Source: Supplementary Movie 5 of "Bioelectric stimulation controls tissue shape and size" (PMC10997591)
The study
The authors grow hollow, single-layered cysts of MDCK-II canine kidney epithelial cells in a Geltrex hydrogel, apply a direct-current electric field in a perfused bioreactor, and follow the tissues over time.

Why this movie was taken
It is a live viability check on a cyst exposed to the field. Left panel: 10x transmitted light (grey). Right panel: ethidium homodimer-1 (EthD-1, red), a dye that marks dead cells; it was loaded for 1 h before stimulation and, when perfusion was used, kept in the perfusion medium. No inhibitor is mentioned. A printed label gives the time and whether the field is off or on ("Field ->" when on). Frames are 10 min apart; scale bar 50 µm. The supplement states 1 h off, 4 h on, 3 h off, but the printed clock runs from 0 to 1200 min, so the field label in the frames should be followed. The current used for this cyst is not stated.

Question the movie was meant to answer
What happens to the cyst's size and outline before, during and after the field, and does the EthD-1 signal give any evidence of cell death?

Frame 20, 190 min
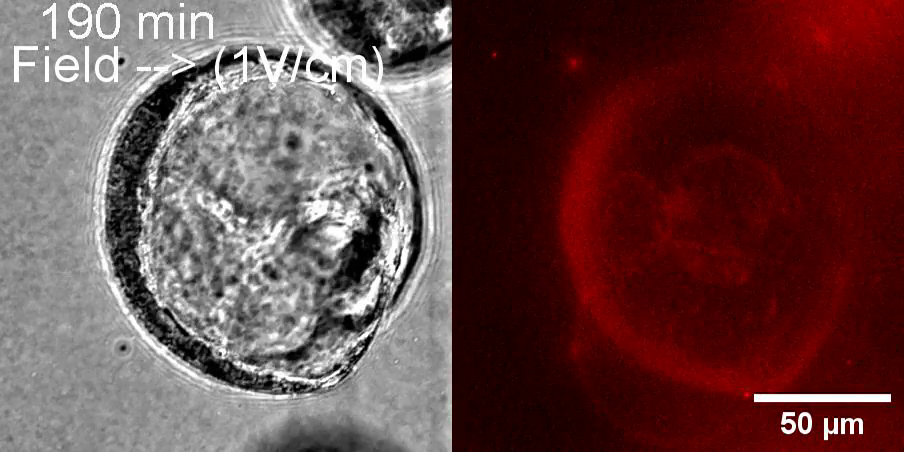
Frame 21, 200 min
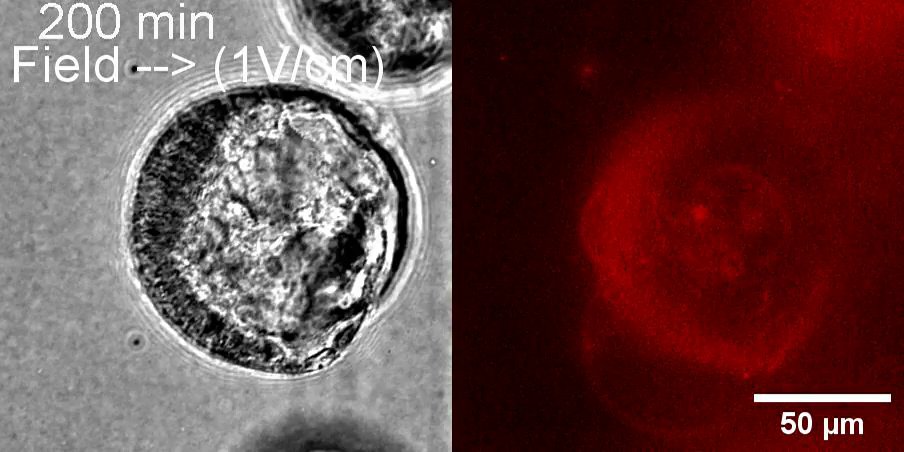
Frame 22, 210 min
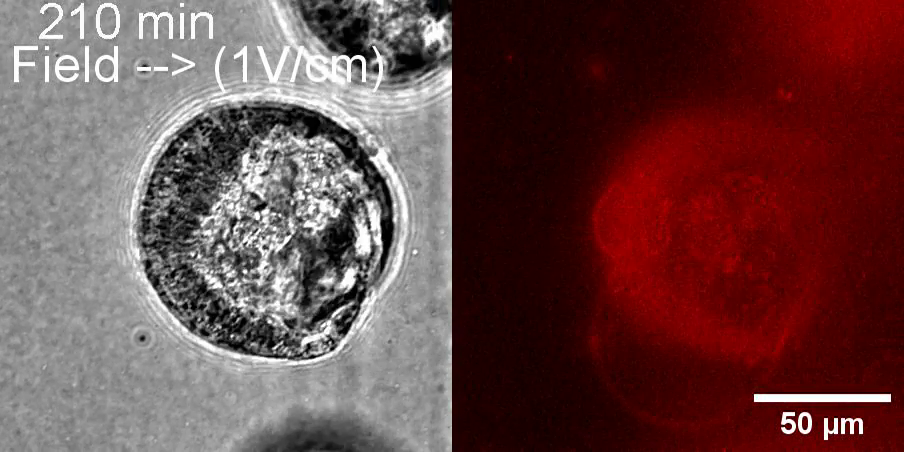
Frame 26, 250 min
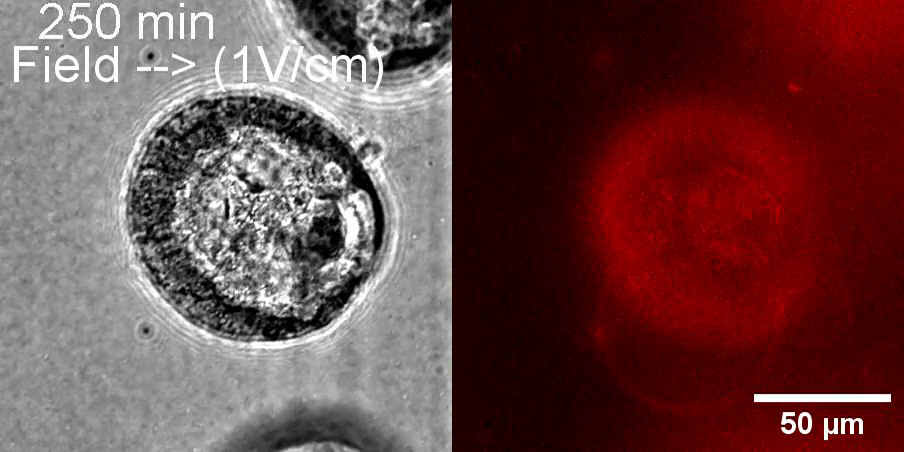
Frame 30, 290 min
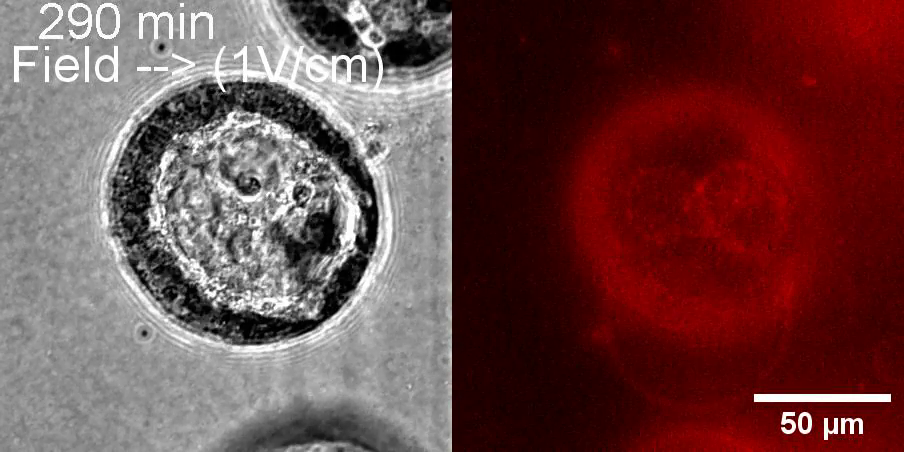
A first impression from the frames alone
The cyst collapses and then refills under an unchanged field. The cyst reaches about 117 by 124 µm at 190 min, then loses roughly a third of its volume in one 10-min step. It deflates to about 91 µm by 220 min and refills to about 100 µm by 290 min, all with the field label unchanged. Gel specks recoil inward during the collapse, so this is not only a focus change. A stretched epithelium with a pressure-released seal that recloses while ion-driven filling continues would behave this way; Hydra spheroids show inflation and rupture cycles (PMC8664257). No wall nucleus brightens with EthD-1, so the leak appears to need no detectable cell death. The opening itself is not resolved.

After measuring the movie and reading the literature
Electrically filled cysts collapse and refill
Under an electric field labelled as constant, this hollow kidney-cell cyst lost about 60% of its volume in half an hour and partly refilled, and a re-check found collapse followed by refilling in a second cyst of the same paper, and a small slow dip in a third.

What is untested comes first. Nothing here shows the opening, proves that it lies between cells, or shows that ions drive the refill. Dextran, a junction marker and a current log are needed and do not exist for these files.

What is seen is solid. This cyst rose from 294 to 952 pL, fell to 589 pL in one 10-min step and 373 pL by 220 min, then refilled to 494 pL by 300 min with the field label on. The surrounding gel agrees: all 30 matched specks move out before the collapse, all 18 matched move in during the first step, and 38 of 38 in the third. Two things count against a perfectly clean reading: 14 of 32 specks could not be matched in the first step, and early in the refill 20 of 33 specks still moved inward. Background sharpness also falls a little from frame 22, too late to explain the first step.

Refractile material appears outside the upper right wall in the first collapsed frame and a blob stays there. This suggests an exit site, although texture also rises on the right and later at lower left. EthD-1 shows no new bright wall nucleus, but cannot exclude loss of one or two cells.

Re-checking the other movies overturned my first filing, which found no repeat. Movie 1, described as inflating isotropically at medium current, shrinks by 22% in area at 120-130 min, refills, then shrinks by 20% at 160-170 min, and its gel specks go in, out and in again (39 of 51, 71 of 73, 56 of 61). Confocal z-drift is possible but would not give coherent radial motion. Movie 4, described as inflating steadily, has a slow 16-17% dip and rebound. Movies 3 and 6 show no clear collapse.

The paper reports bursting in the strongest field, self-repair, mostly no further inflation, and no EthD-1 evidence of death. So the collapse is already reported and explained there. Left over is refilling after collapse, seen in two of five movies, and a second collapse in one, at medium current. Fill, rupture and refill cycles are known in Hydra and the zebrafish endolymphatic sac, so this is a new case of a known kind. Five chosen movies cannot say how common it is; following single cysts in the authors' raw traces would (Supplementary Figure 3, overlaid as printed).

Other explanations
1. Focus, rotation or z-reshaping, about 3%: in-plane gel moves inward at 18 of 18 and 38 of 38 matched specks. Some focus change from frame 22 counts for it.
2. Unlogged fall in current or osmolarity change, about 5%: against it, field-off gives a plateau rather than a collapse, and Movie 1 collapses twice. Not excluded, as current is not logged.
3. Active contraction or leakiness without a breach, about 4%: fits the slow Movie 4 dip; less so a -38% step with outside debris.
4. Death or extrusion of a wall cell as the opening: undecided, a sub-type of the best explanation.
5. For Movie 1 alone, z-drift: streaked frames 12 and 16 and new specks at frame 14 count for it; coherent radial gel motion counts against it.

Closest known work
Nearest: PMC10997591 (opened; source). Same: bursting, deflation under the field, self-repair, no EthD-1 sign of death. Left over: measured refilling here, and collapse, refill and second collapse at medium current in Movie 1.
PMC8664257 (opened, passages): Hydra spheroids fill osmotically, rupture at a critical stretch, deflate, repeat. Same cycle; no field, other animal.
PMC6008045 (opened, passages): zebrafish endolymphatic sac fills slowly and deflates fast every 0.3-4.4 h through a small opening. Same logic; a built-in valve.
PMC12807866 (search extract only): permeability lowers lumen pressure in pancreatic organoids.

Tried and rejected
Frames 1-10 outlines of a check (inner edge; redone). A check failed. Movie 4 outlines of a check broke where the red ring opens; redone with a hull (36) and grey outline (40, unusable after about frame 29). Hull areas for Movies 1 and 6 in a check were distorted by the label and debris; redone (41). In a check Movie 1's first frames are undersized, so only ratios between later frames are used; its frame 12 dip (-7%) is not counted because the frame is streaked and only 46% of specks matched. Automatic wall thickness is unreliable in frames 7 and 23 (34). Neighbour cysts are cut by the frame. The pre-collapse jump (709 to 952 pL) has gel support for its direction, not its size. Searches 16, 17, 25, 26, 28, 32 found no closer MDCK case.

